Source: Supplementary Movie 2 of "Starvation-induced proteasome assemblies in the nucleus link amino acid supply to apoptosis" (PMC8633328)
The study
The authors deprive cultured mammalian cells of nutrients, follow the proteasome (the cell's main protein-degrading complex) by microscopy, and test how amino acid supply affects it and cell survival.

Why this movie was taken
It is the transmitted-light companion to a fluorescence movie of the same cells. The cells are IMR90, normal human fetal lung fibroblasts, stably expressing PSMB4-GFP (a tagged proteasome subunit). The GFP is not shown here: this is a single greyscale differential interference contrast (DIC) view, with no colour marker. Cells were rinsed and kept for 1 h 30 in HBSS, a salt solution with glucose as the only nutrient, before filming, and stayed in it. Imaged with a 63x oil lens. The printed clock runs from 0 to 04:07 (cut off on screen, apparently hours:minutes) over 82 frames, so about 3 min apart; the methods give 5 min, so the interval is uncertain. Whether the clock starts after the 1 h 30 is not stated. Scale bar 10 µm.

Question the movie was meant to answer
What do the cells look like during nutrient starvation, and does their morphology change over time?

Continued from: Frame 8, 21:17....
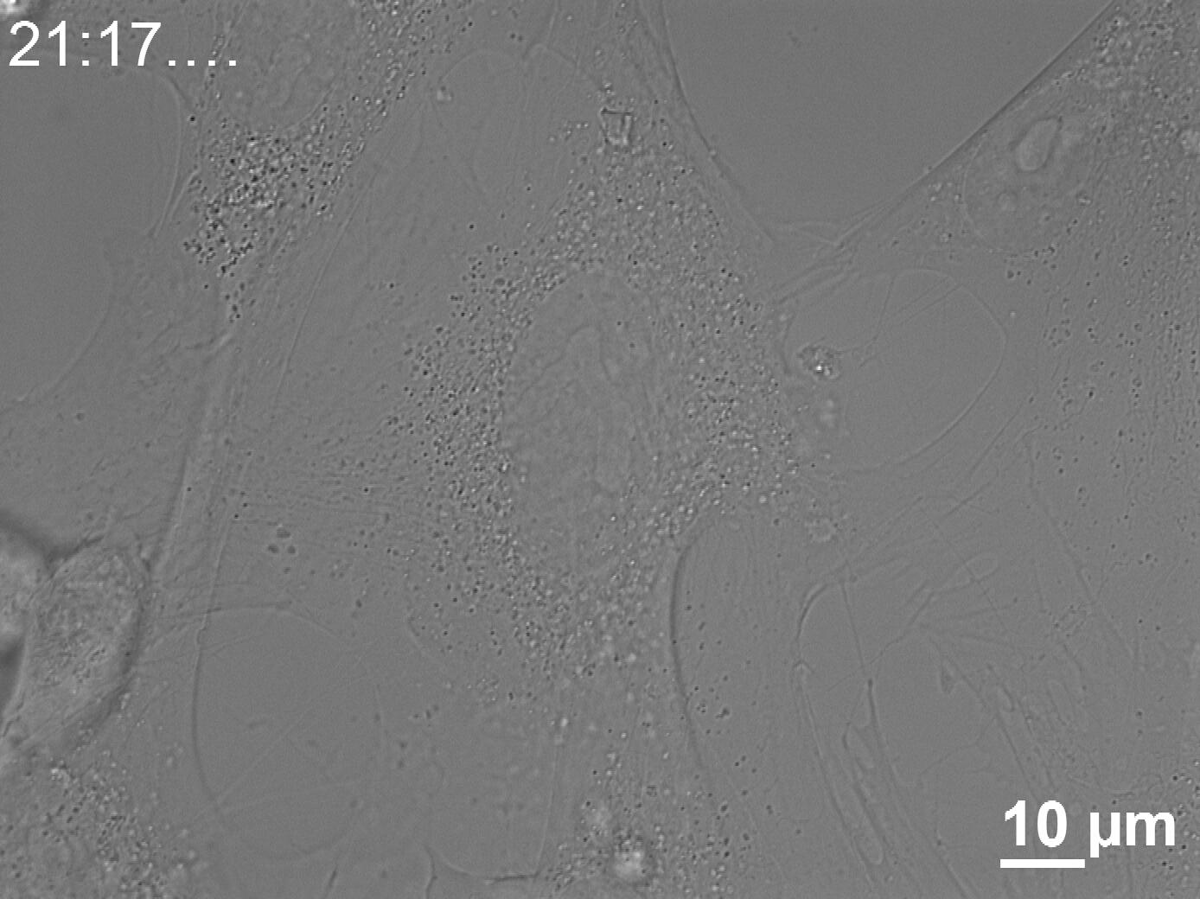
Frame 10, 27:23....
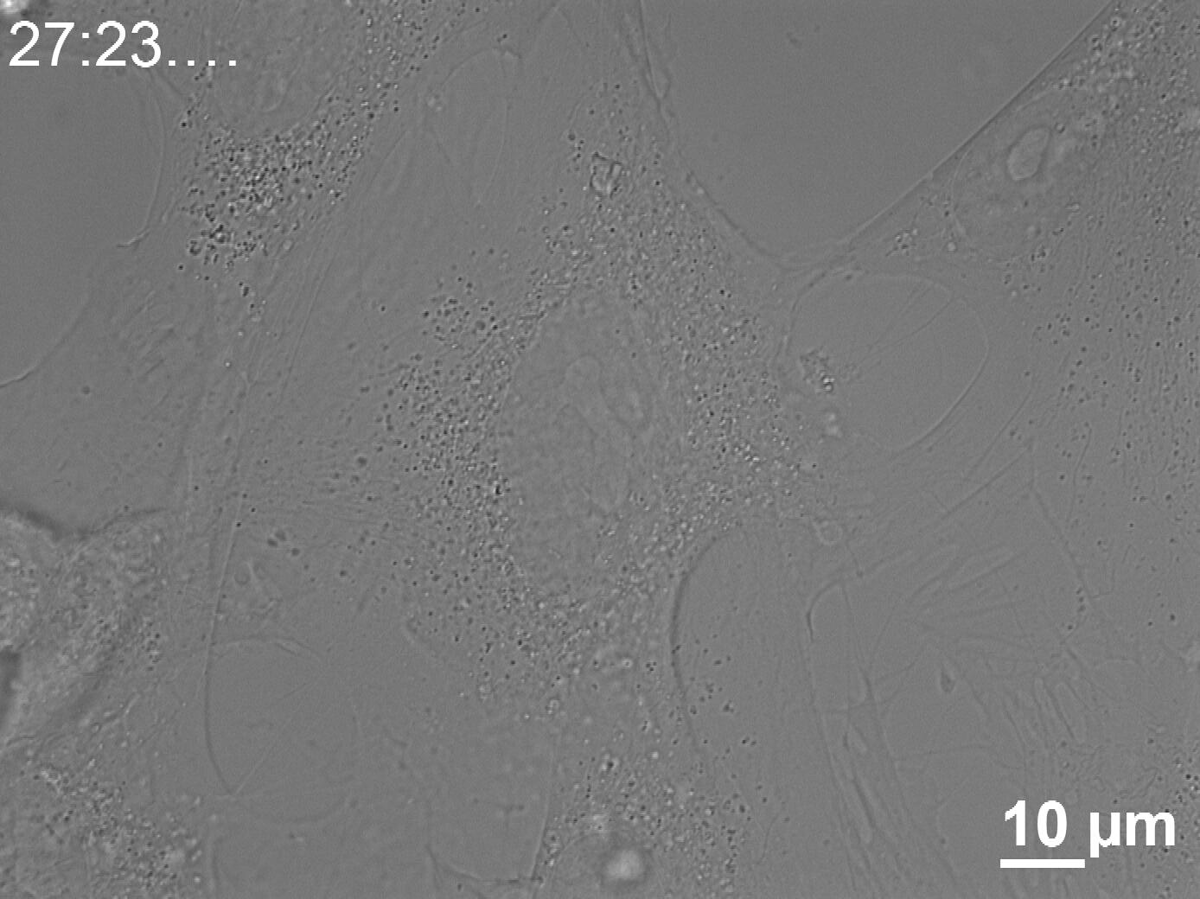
Both daughters are now respreading, and the process has sped up. In the first three minutes the visible daughter lost most of the thick, shaded rim on its flank. It has since broadened into a low wedge whose upper corner reaches toward the neighbouring fibroblast. Distinct dark granules now lie in its flank, as if vesicles are moving into thinning cytoplasm. Falling cortical tension and new adhesions with Arp2/3-driven protrusion probably drive this, although DIC shows neither. The sister has also lost its bright, thick look, so the unevenness noted at 21:17 is lessening. The pair remain in contact, with no bridge or nuclear outline resolved.

The spread fibroblasts are still motile: a thin margin beside the daughters has advanced about 4 µm into the cell-free gap, and a small ruffle-like fold has appeared behind it. Between the central cell and its right-hand neighbour, a thin web has drawn back into a smooth, tensed arch. Amino acid deprivation has not stopped actin remodelling here.

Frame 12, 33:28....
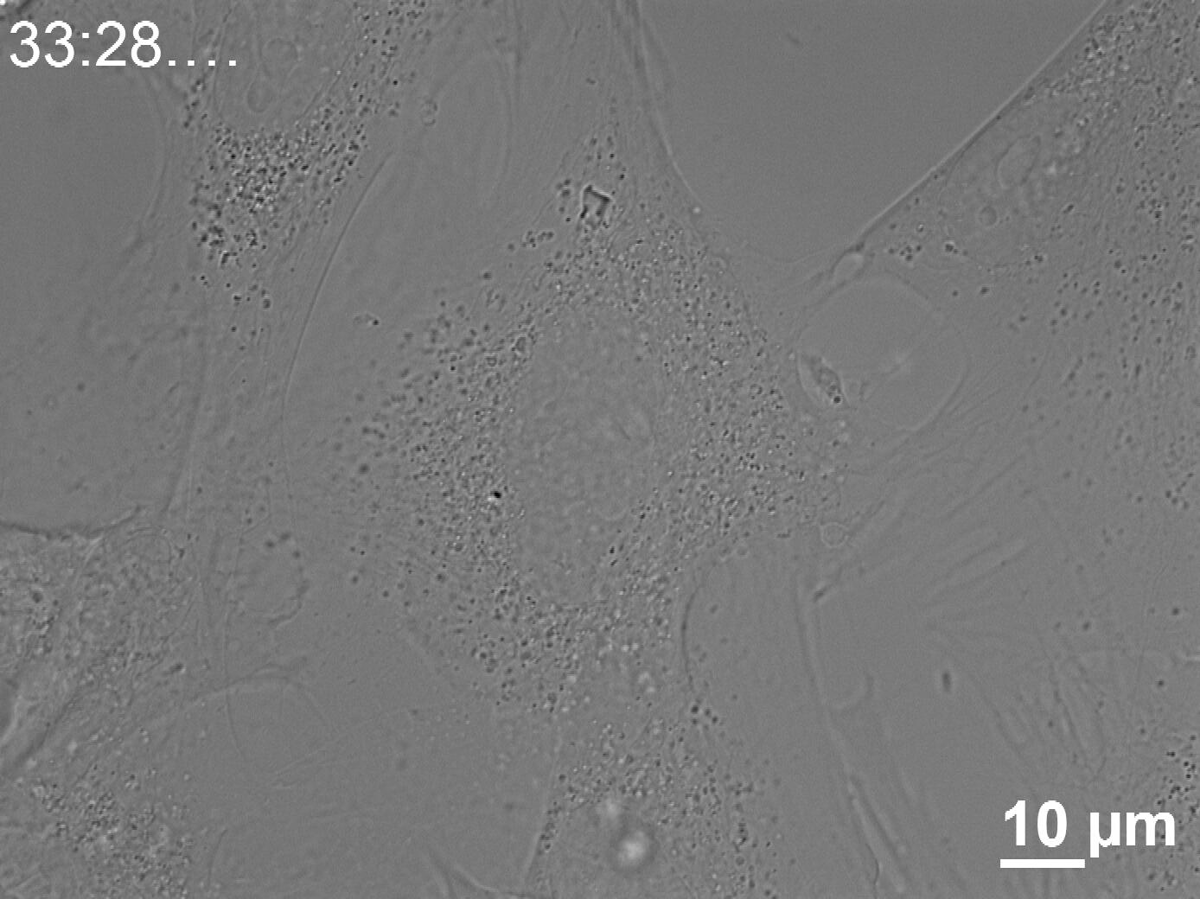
The visible daughter has become much flatter over about six minutes, mostly in the first three. Its thick, shaded shoulder has dropped to a thin edge with a short spread tip against its neighbour, and its granules now spread through a low body that blends into adjacent cytoplasm. Fine curved filaments are visible near that tip, consistent with actin reorganising as adhesions form. The sister still abuts it, and neither a nuclear outline nor a midbody is clear. Focus has shifted slightly, sharpening granules and blurring the central nucleoli, but this alone would not remove the shoulder.

The thin margin beside the daughters has advanced steadily by another 4 µm or so into the cell-free gap, showing sustained protrusion. At the opposite contact, the right-hand neighbour's tip has gathered into a small bulb, leaving faint strands to the central cell, probably a partial release under tension. In the central cell, an angular inclusion has moved about 3 µm toward the nucleus, perhaps by dynein transport or cytoplasmic flow. No starvation damage is visible.

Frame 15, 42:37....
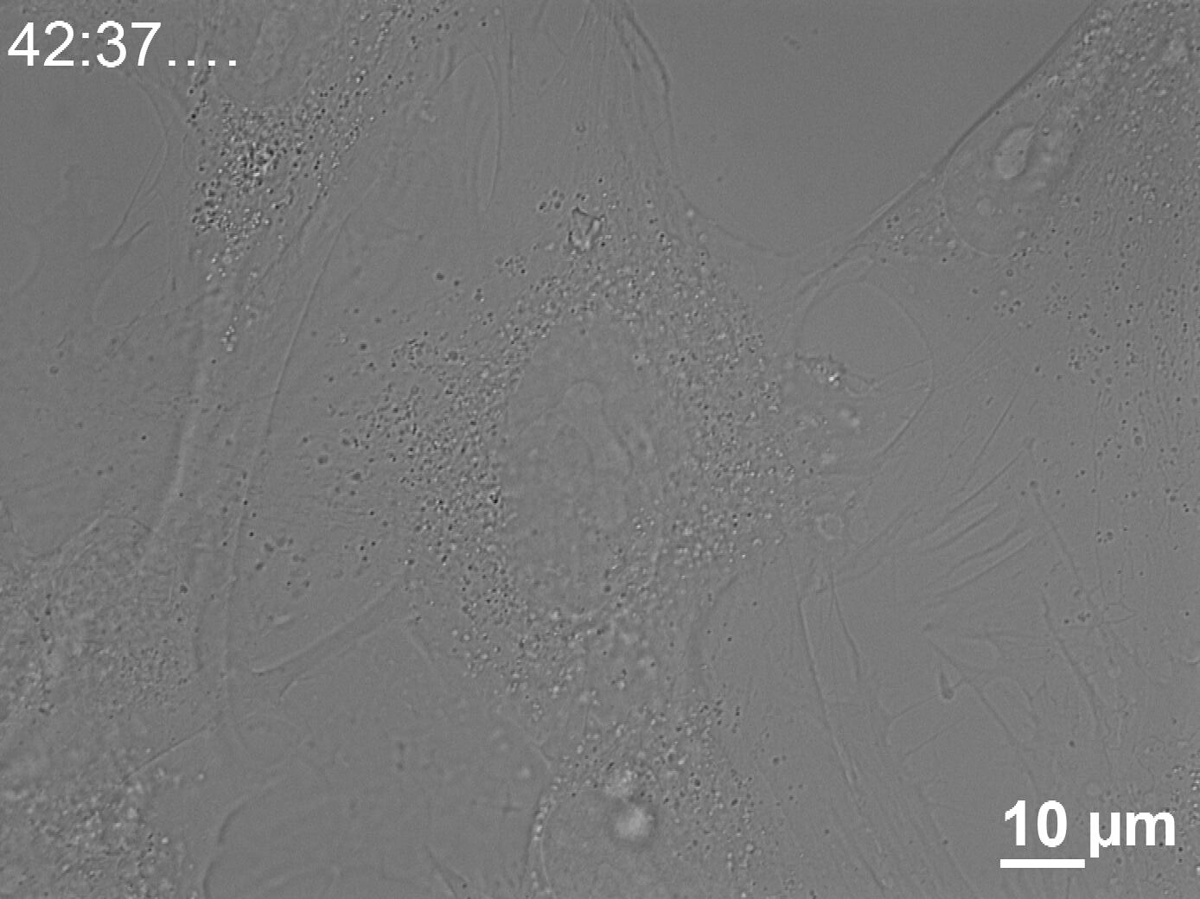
The daughters are completing their flattening, and nearby thin cytoplasm is being remodelled fast. The visible daughter's upper edge, still sharply shaded at 36:30, sinks from 39:33 until its granular body blends with its neighbours. Focus has shifted, but loss of rim shading while granules stay visible fits thinning. No nuclear outline or midbody is resolved. The spindle-shaped fibroblast beneath them is meanwhile leaving: in the companion fluorescence its nucleus has slid almost out of the field and its long tail has thinned and faded.

The margin beside the daughters no longer advances as a smooth front. It throws out a pointed fold about 7 µm in three minutes, and by 39:33 a ridge reaches the central fibroblast's border; now it is a separate straight strip about 20 µm long. Actin polymerisation probably drove the extension and tension straightened it, though which cell owns the strip is unclear.

On the opposite side, the right-hand neighbour is closing the rounded cell-free window between itself and the central cell, which narrows from about 20 to 16 µm as a thin margin advances. The neighbour's bulb is gone and a smooth arch again joins the two cells. The granular knob at the central cell's edge persists, looking flatter mainly because focus shifted. No starvation damage is visible.

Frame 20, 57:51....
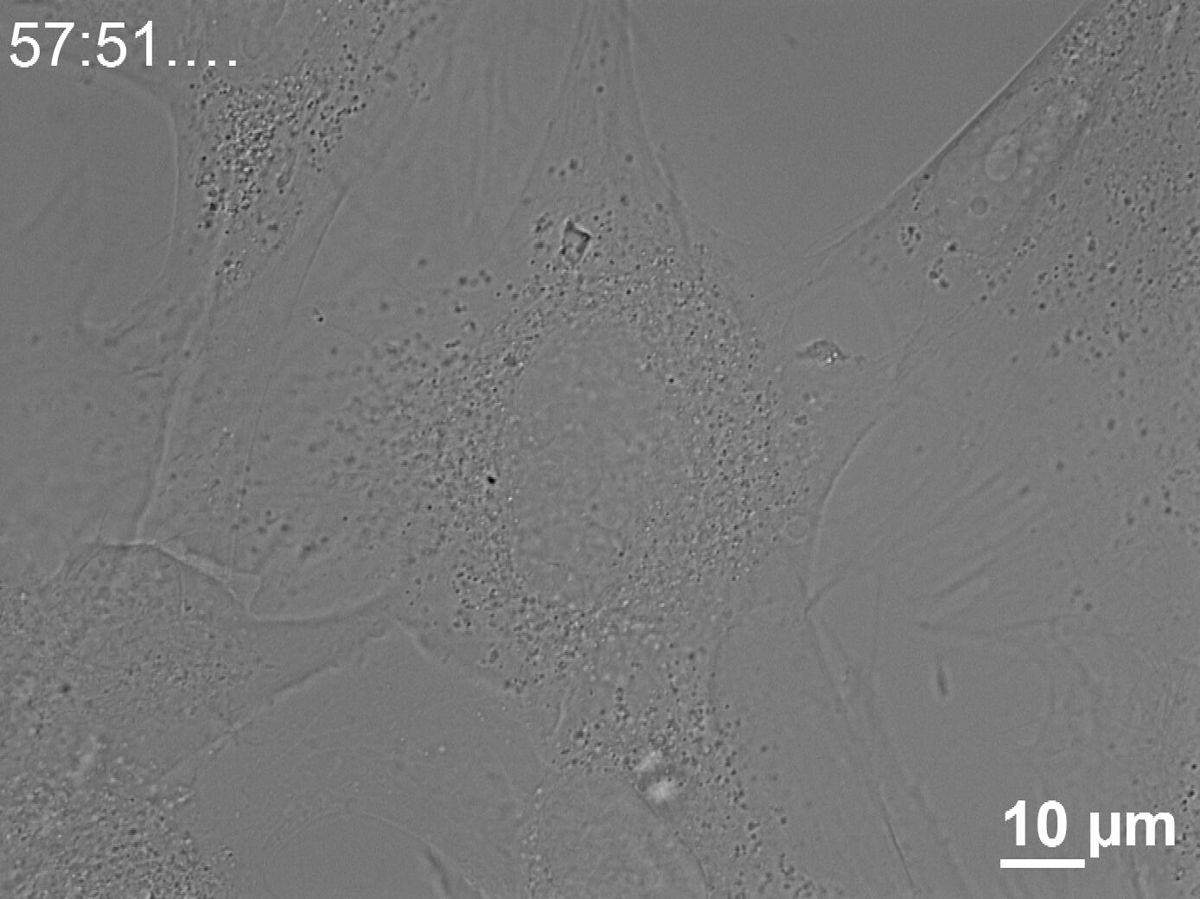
The spread daughter is now sending a broad lamella toward the central fibroblast, the next stage of its re-adhesion. The narrow strip of 42:37 widens first, and by 51:46 it has become a nearly organelle-free sheet, about 16 µm long and up to 8 µm wide, with a concave, tensed free edge running back to the daughter's body. After that it holds its shape, suggesting that protrusion gave way to anchorage. Continuity with the daughter's body makes it the likely owner, and the sheet, like the daughter, carries almost no PSMB4-GFP in the companion fluorescence. The raised fold along the sheet's upper border does carry that label, so it is probably a ruffle or lifted edge of the central fibroblast's own lateral extension, where the two cells overlap. No midbody or new nucleus is resolved.

On the opposite side, the cell-free window between the central cell and its right-hand neighbour narrows further, from about 16 to 11 µm, while the contact below it is remodelled into a deeper concave arch, probably by actomyosin tension.

The darker, larger-looking granules and lost nuclear folds largely follow a focus change, so they are not evidence of autophagy. After another 15 minutes, no spread cell shows blebbing or collapse.

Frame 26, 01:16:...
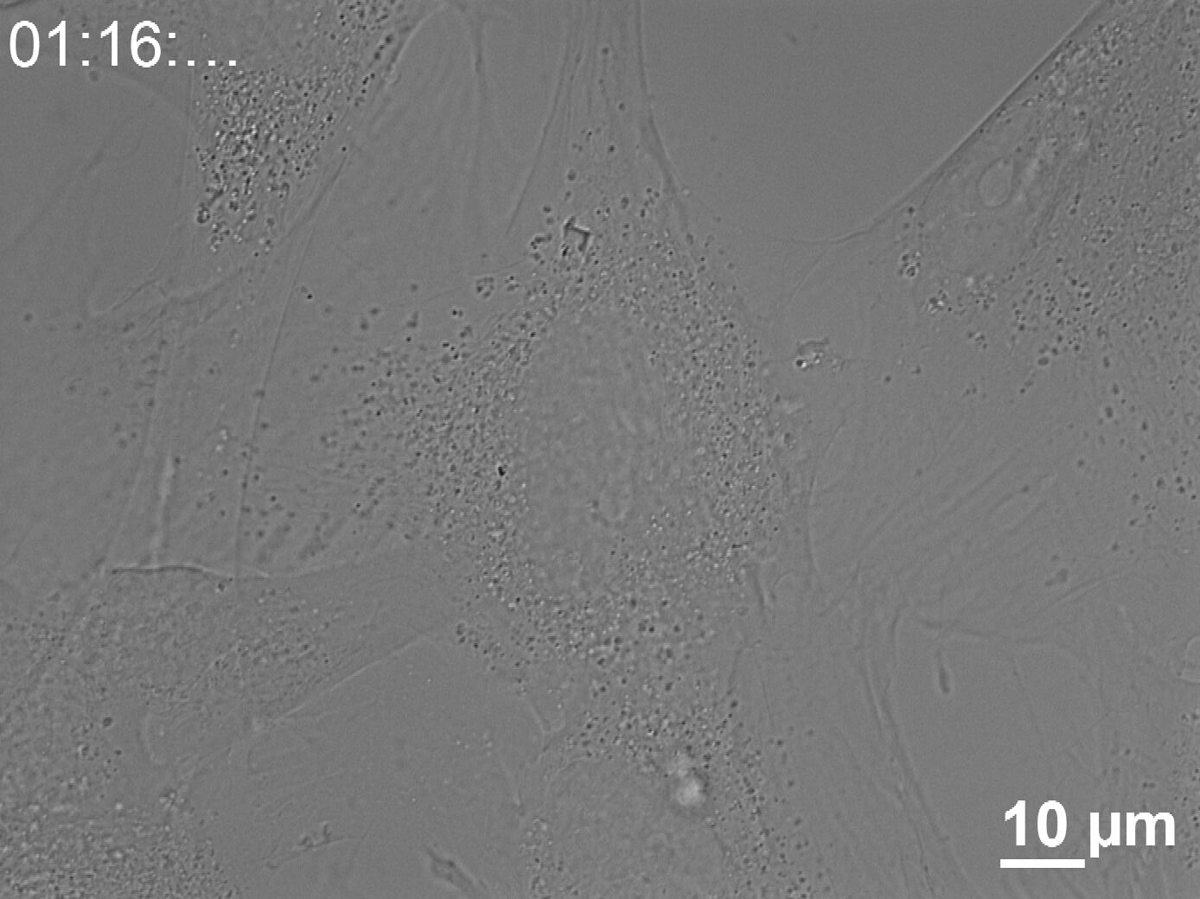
The daughter is turning its new lamella into ordinary spread cytoplasm. Granules that stopped at the base of the sheet at 57:51 now extend well into it, and the sheet has broadened a few microns and become continuous with the central fibroblast's lower margin. The raised, kinked fold where the central cell overlaps it flattened early, leaving a thin line. Probably the front has adhered, so ruffling has died down and organelles are entering behind it, perhaps along microtubules.

A thick tail crossing the central cell's extension lets go at its far end and recoils toward the daughters. Its upper end detaches from beside the granular cell above by about 01:07, then moves down steadily with a thickened tip, the tail shortening from about 27 µm at 01:10 to about 13 µm now. Release of the tip adhesion under myosin tension would explain this. The tail lies where the departing spindle-shaped cell's process ran earlier, so it is probably the last of that process, though its label is too faint here to prove it.

The central nucleus stays oval and its cell anchored; changes in granule contrast track focus. The clock passing from 57:51 to 01:00 confirms the minutes-and-seconds reading, so starvation has now continued over an hour on camera without visible collapse.

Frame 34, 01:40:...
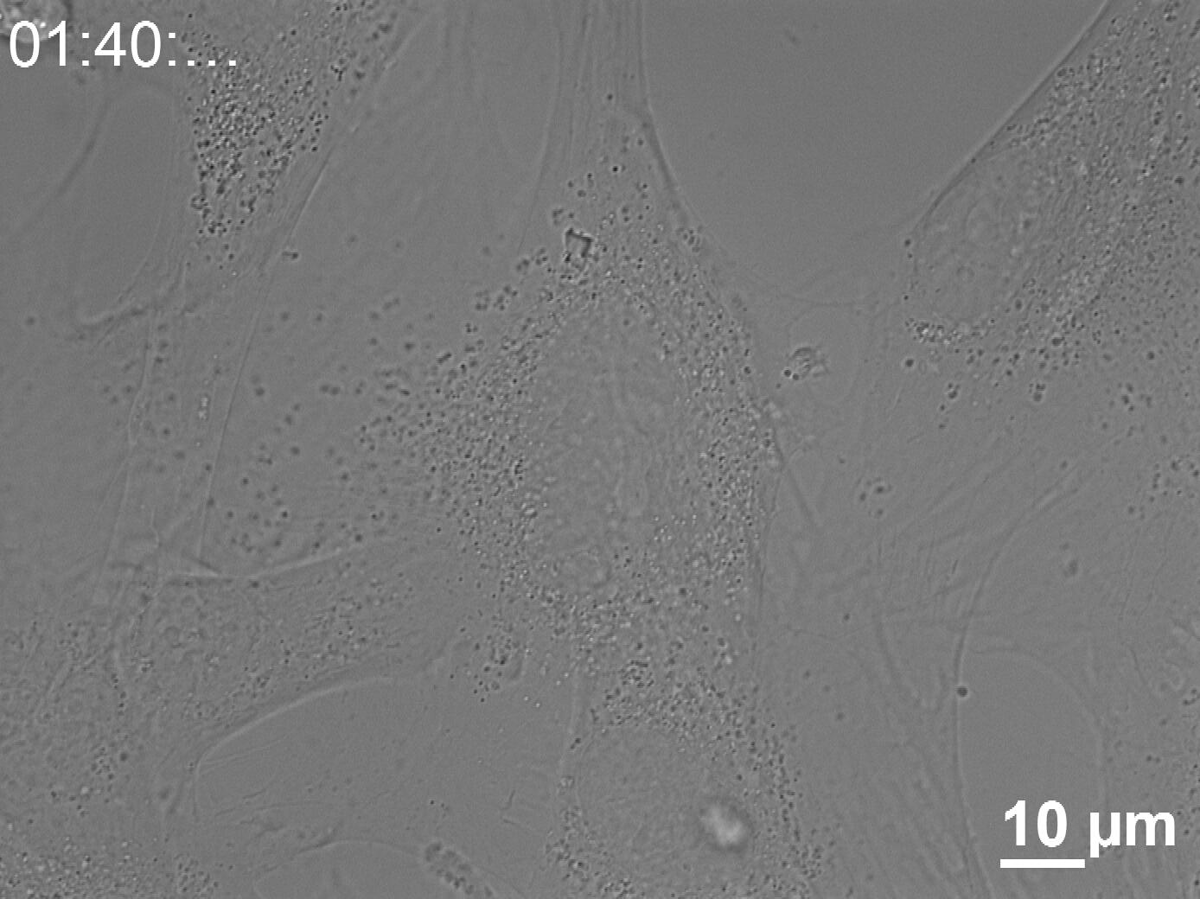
The fibroblasts are renewing their margins under tension as they enter a third hour or more of starvation. The daughter's lamella has exchanged a fairly straight lower edge for a smooth concave arch, forming by about 01:28 and deepening since. Its granules remain spread through the sheet, so it is probably anchored at both ends and pulled inward between them by actomyosin, as in the older spread cells. The central cell's raised edge along its upper border has given way to a lower, straighter ridge. A rounded, granule-poor area with nucleolus-like spots now shows in the daughter's body, partly ringed by granules, the first hint of a rebuilt nucleus.

The cell below the central one has shifted sideways beneath it: its left margin moves by about 5 µm and its nucleus by a similar amount, so the body is travelling, not just the edge. That nucleus now stands out beneath a cap of granules, though focus helps. On the right, loose strands have been replaced by a long smooth edge around a cell-free gap, and the right-hand neighbour's tapered extension toward the central cell is reduced to a thin web. The central cell keeps its nucleus and spread shape; none shows starvation blebbing or collapse.

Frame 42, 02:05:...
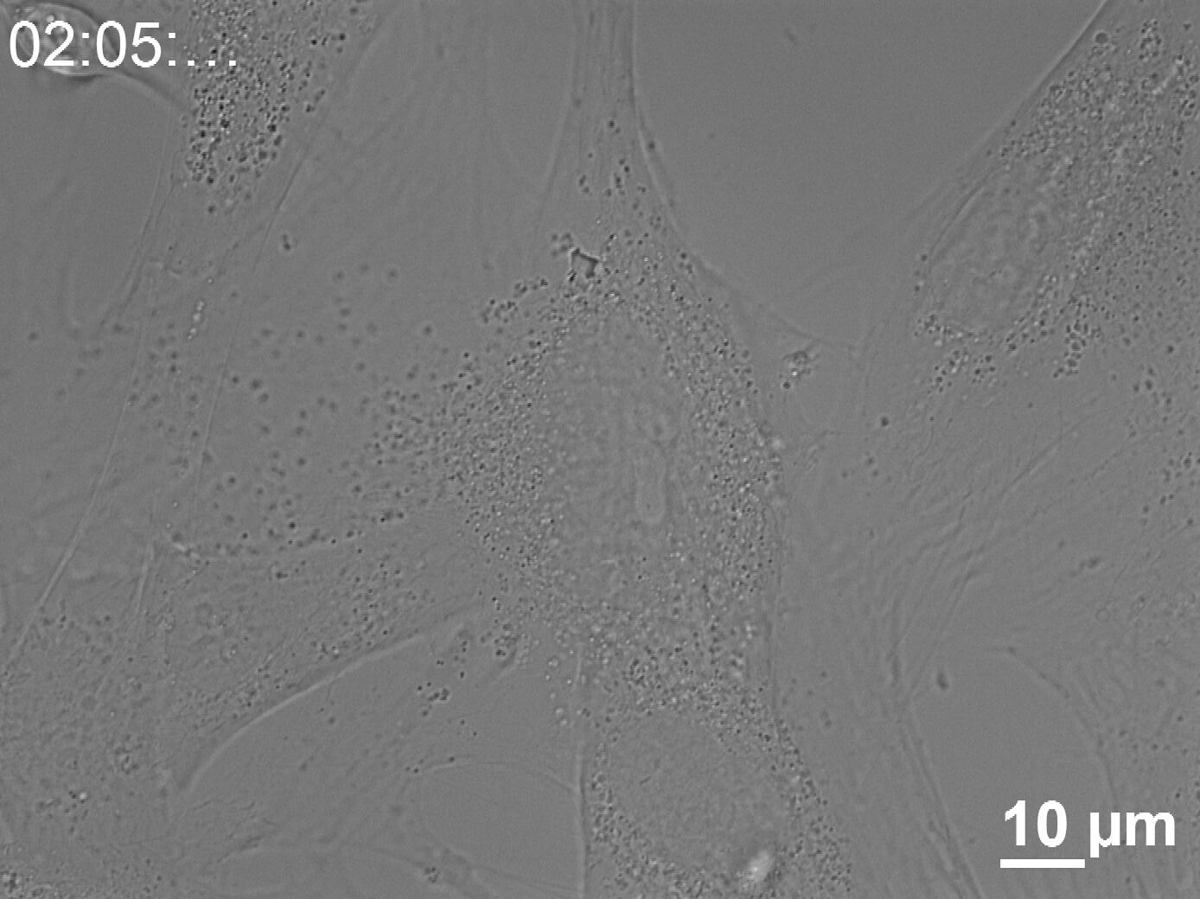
The fibroblasts keep trading territory: one margin gives way while thin cytoplasm spreads into the space. The daughter's concave edge has drawn in by about 3–4 µm near the central cell, making the arch more oblique, and the ridge above it has flattened. From about 01:52 a very thin lamella becomes visible crossing the gap beneath it. Granules once packed beside the daughter's tip then lie several microns out along this sheet, and a new curved margin follows near the lower cell. In the companion fluorescence the sheet and the strip of granules carry PSMB4-GFP continuous with the central fibroblast, so that cell is probably sending a process out under the unlabelled daughter. Actin protrusion probably opened the path and microtubule transport or cytoplasmic flow carried the vesicles in.

On the opposite side, the central cell now reaches the granular knob through a pointed web, while the right-hand neighbour's margin has receded slightly. A nucleus is now recognisable in the visible daughter as a granule-poor oval with nucleolus-like spots.

A thick body at the upper-left corner has come further into view. It is not round but teardrop-shaped, full of refractile vesicles, and tethered by a thin process to its neighbour, so it is a compact, poorly spread cell rather than a typical mitotic one. Whether it is retracting or spreading cannot be told. The spread cells keep their nuclei, and none shows blebbing or collapse.

